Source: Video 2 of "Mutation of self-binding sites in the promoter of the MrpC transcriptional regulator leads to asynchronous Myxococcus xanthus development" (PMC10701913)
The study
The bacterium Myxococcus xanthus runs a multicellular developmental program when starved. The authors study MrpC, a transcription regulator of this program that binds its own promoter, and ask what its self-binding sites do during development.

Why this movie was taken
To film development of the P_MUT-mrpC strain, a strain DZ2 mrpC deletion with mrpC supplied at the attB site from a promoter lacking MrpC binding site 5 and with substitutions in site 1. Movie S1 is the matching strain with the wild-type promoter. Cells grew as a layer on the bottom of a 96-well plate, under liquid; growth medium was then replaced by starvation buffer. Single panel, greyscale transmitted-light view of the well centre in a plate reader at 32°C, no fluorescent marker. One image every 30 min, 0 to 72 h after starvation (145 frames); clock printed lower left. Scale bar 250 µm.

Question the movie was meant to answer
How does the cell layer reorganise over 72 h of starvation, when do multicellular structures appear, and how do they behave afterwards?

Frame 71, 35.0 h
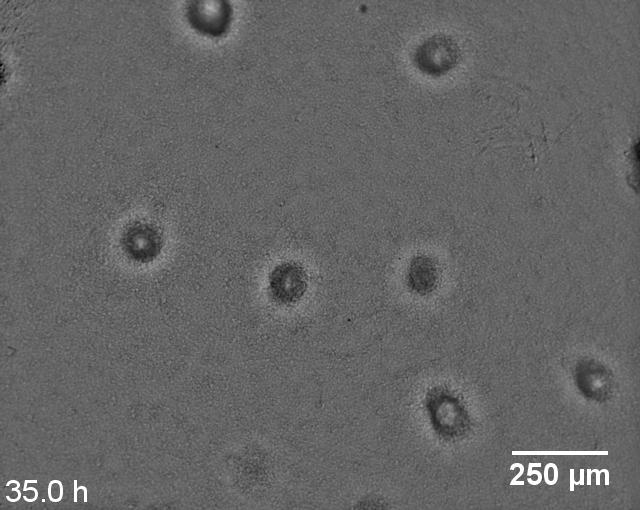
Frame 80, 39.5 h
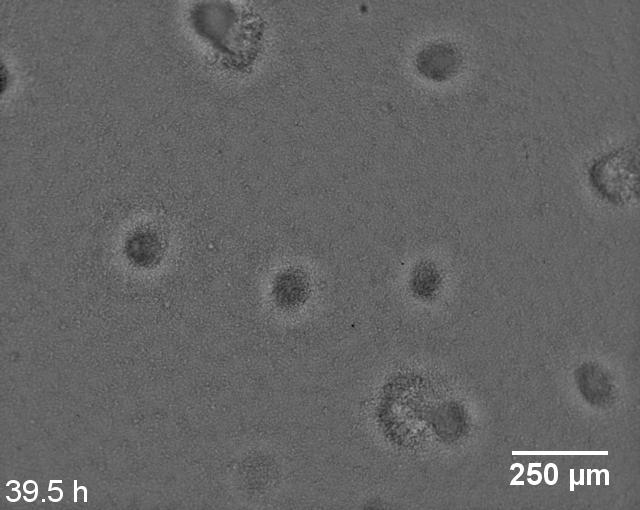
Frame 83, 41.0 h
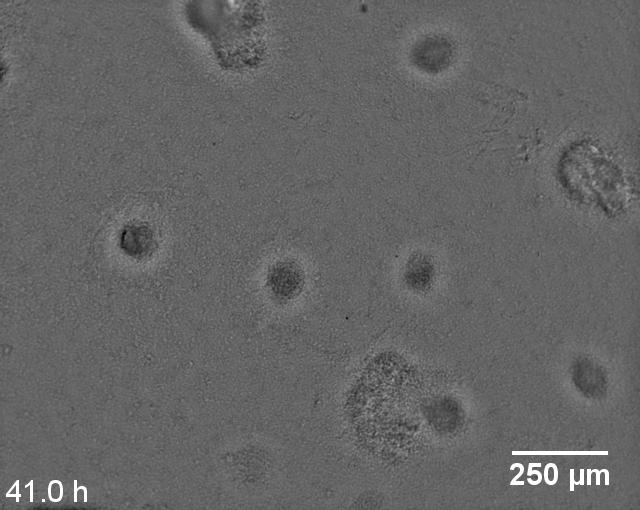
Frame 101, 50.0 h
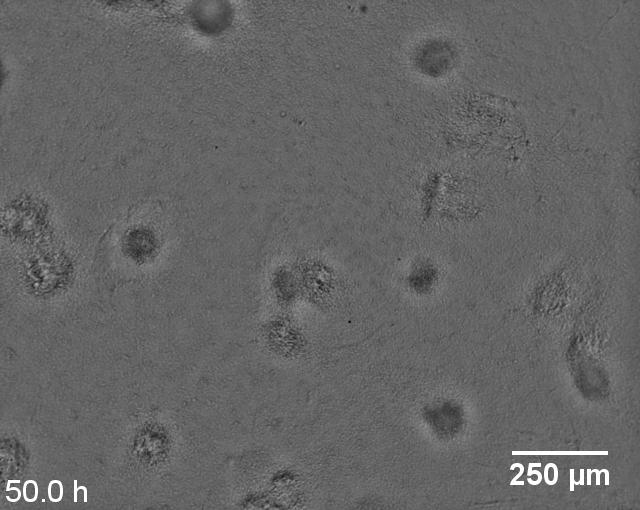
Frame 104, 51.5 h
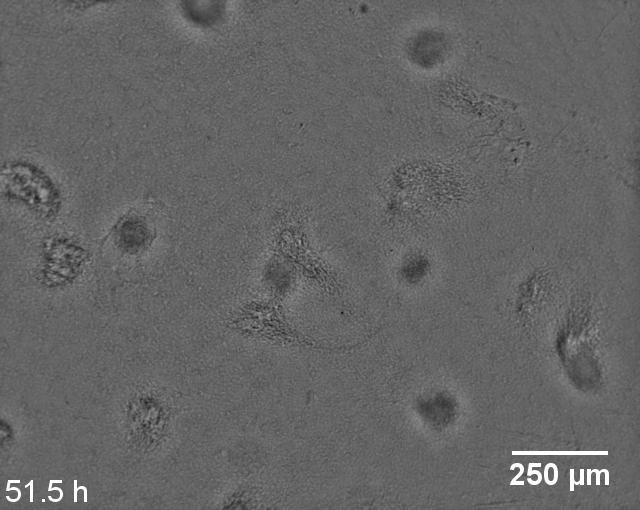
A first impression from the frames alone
The population divides into stationary cores and cohesive motile groups that persist to 72 h. From about 35-37 h, two mounds and a mass at the thicker-side border release granular cell groups, while dark compact cores stay in place. The groups travel hundreds of micrometres, split and sometimes rejoin, and are still changing shape at 72 h. By the notes' comparison, the wild-type-promoter well shows no such groups. Late in development, cells normally sporulate in place, lyse, or remain as scattered peripheral rods. A lasting multicellular motile state beside mature-looking cores suggests that altered MrpC self-binding lets cell fates fall out of step. The split is seen; the MrpC cause and the sporulating identity of the cores are inferred.

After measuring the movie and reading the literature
Starved bacteria split into fixed mounds and roaming swarms
In one well of a Myxococcus strain whose developmental regulator MrpC cannot properly restrain its own gene, two of seven mounds were seen to shed cohesive roaming groups, and such groups were still present three days after starvation; the source paper already reports this and calls the groups developmental swarms.

Starved Myxococcus xanthus normally gathers into mounds whose cells become spores. In this one well of the strain with a mutated mrpC promoter, the population visibly divides. From about 35.5 h, 2 of 7 mounds push out a granular group from one side and leave a dark core; 5 of 7 darken in place without visible release. Further groups come in over the borders. All six measurable cores stay within about 5 um late in the movie, whereas groups travel up to 429 um net in unbroken links, mostly at 0.2-0.5 um/min. Six of eight hand-followed groups were followed to 72 h, still changing shape. Travel does decline: transient area falls from 65 to 10-12 x10^3 um2. Registration and frame checks rule out jitter or repeated frames. The observation is confirmed.

The wild-type-promoter well shows no such groups. The MrpC-mNeonGreen well does, and the espAC well does not: one well each.

The cause cannot be tested here: there is no reporter, spore count or replicate. The source paper has these and reports the whole finding. It cites Movie S2, names the groups developmental swarms, finds 80 +/- 20% of P_MUT aggregates mobile and 19 of 27 swarms moving at 72 h, and maps and plots them in Fig 1F-G. Its explanation is that weakened self-repression widens the spread of MrpC, leaving some cells at an intermediate level. The first reader's interpretation is therefore close to the authors' hypothesis. The promoter link rests on replicates; intermediate MrpC as direct cause is a correlation from a different, fusion-bearing strain, and total MrpC in P_MUT is raised. Wild-type-promoter aggregates are not motionless in replicates (40 +/- 30% mobile), but move briefly and locally. The nearest other paper I opened, on aggregate dispersal, concerns earlier, size-linked loss of mounds.

A side result may merit a second look. Late on, 7 of 8 swarms compact and flatten roughly together about every 1.65 h as sampled. A tile test agrees for frames 117-145 but not clearly before; empty tiles partly co-vary in one window, and total masked area shows no clear rhythm. The other wells have too few swarms to settle it. I found no mention of it in the paper text or one search. Aliasing or a plate-reader trigger remains possible, and I do not score it as the finding.

Verdict: real, seen in one other relevant strain, and already in the source paper. Interest is low.

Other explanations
1) Ordinary mobile aggregates lasting longer. For: 40 +/- 30% of P_WT aggregates are also mobile. Against: they move at 0.3 um/min within about two diameters and, unlike P_MUT swarms, do not typically leave a fruiting body behind. About 5%.
2) Optical or stage artefact. Against: groups move hundreds of um while 6 of 6 measured cores stay. Below 1%.
3) Ordinary dispersal of unstable mounds (PMC10654071). Fits the bottom mound that fades from about 28-30 h, not D and G, which leave cores and cohesive groups. About 3% for the swarms.
4) Mechanical or adhesion change: raised by the authors, untested, compatible with the best explanation. About 30% as a contributor.

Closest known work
PMC10701913 (source; opened): same movie, phenomenon, persistence, comparison and explanation. Nothing in the stated finding is left as new.
PMC10654071 (opened as excerpts): mounds disperse through changed reversal bias; differs because it concerns early, size-linked dispersal, not cohesive swarms beside retained cores.
PMC13484084 (TodK inactivates MrpC; opened): only 2,611 characters available; none of the searched terms was found.
Glaser and Higgs 2019 (mobile aggregates): not opened, seen only as a citation and abstract in the supplement.

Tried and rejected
First core tracking used wrong coordinates, corrected in a check. A first fixed-ROI synchrony plot was replaced by followed windows with controls. The static ring and speckle correlation between wells was inconclusive. A Video_1 link with 107 um net displacement starts in the static speckle and ends towards a fruiting body; no moving group is seen there, so I read it as mask switching. Stage jitter and mean grey do not explain the late pulses (r -0.16, -0.07, -0.00); image SD co-varies (r 0.62), as expected if swarms supply the contrast but not proof against focus. Cores co-vary with each other (0.58-0.77) but not with the seven swarms, so simple focus change is unlikely, not excluded for thicker objects.

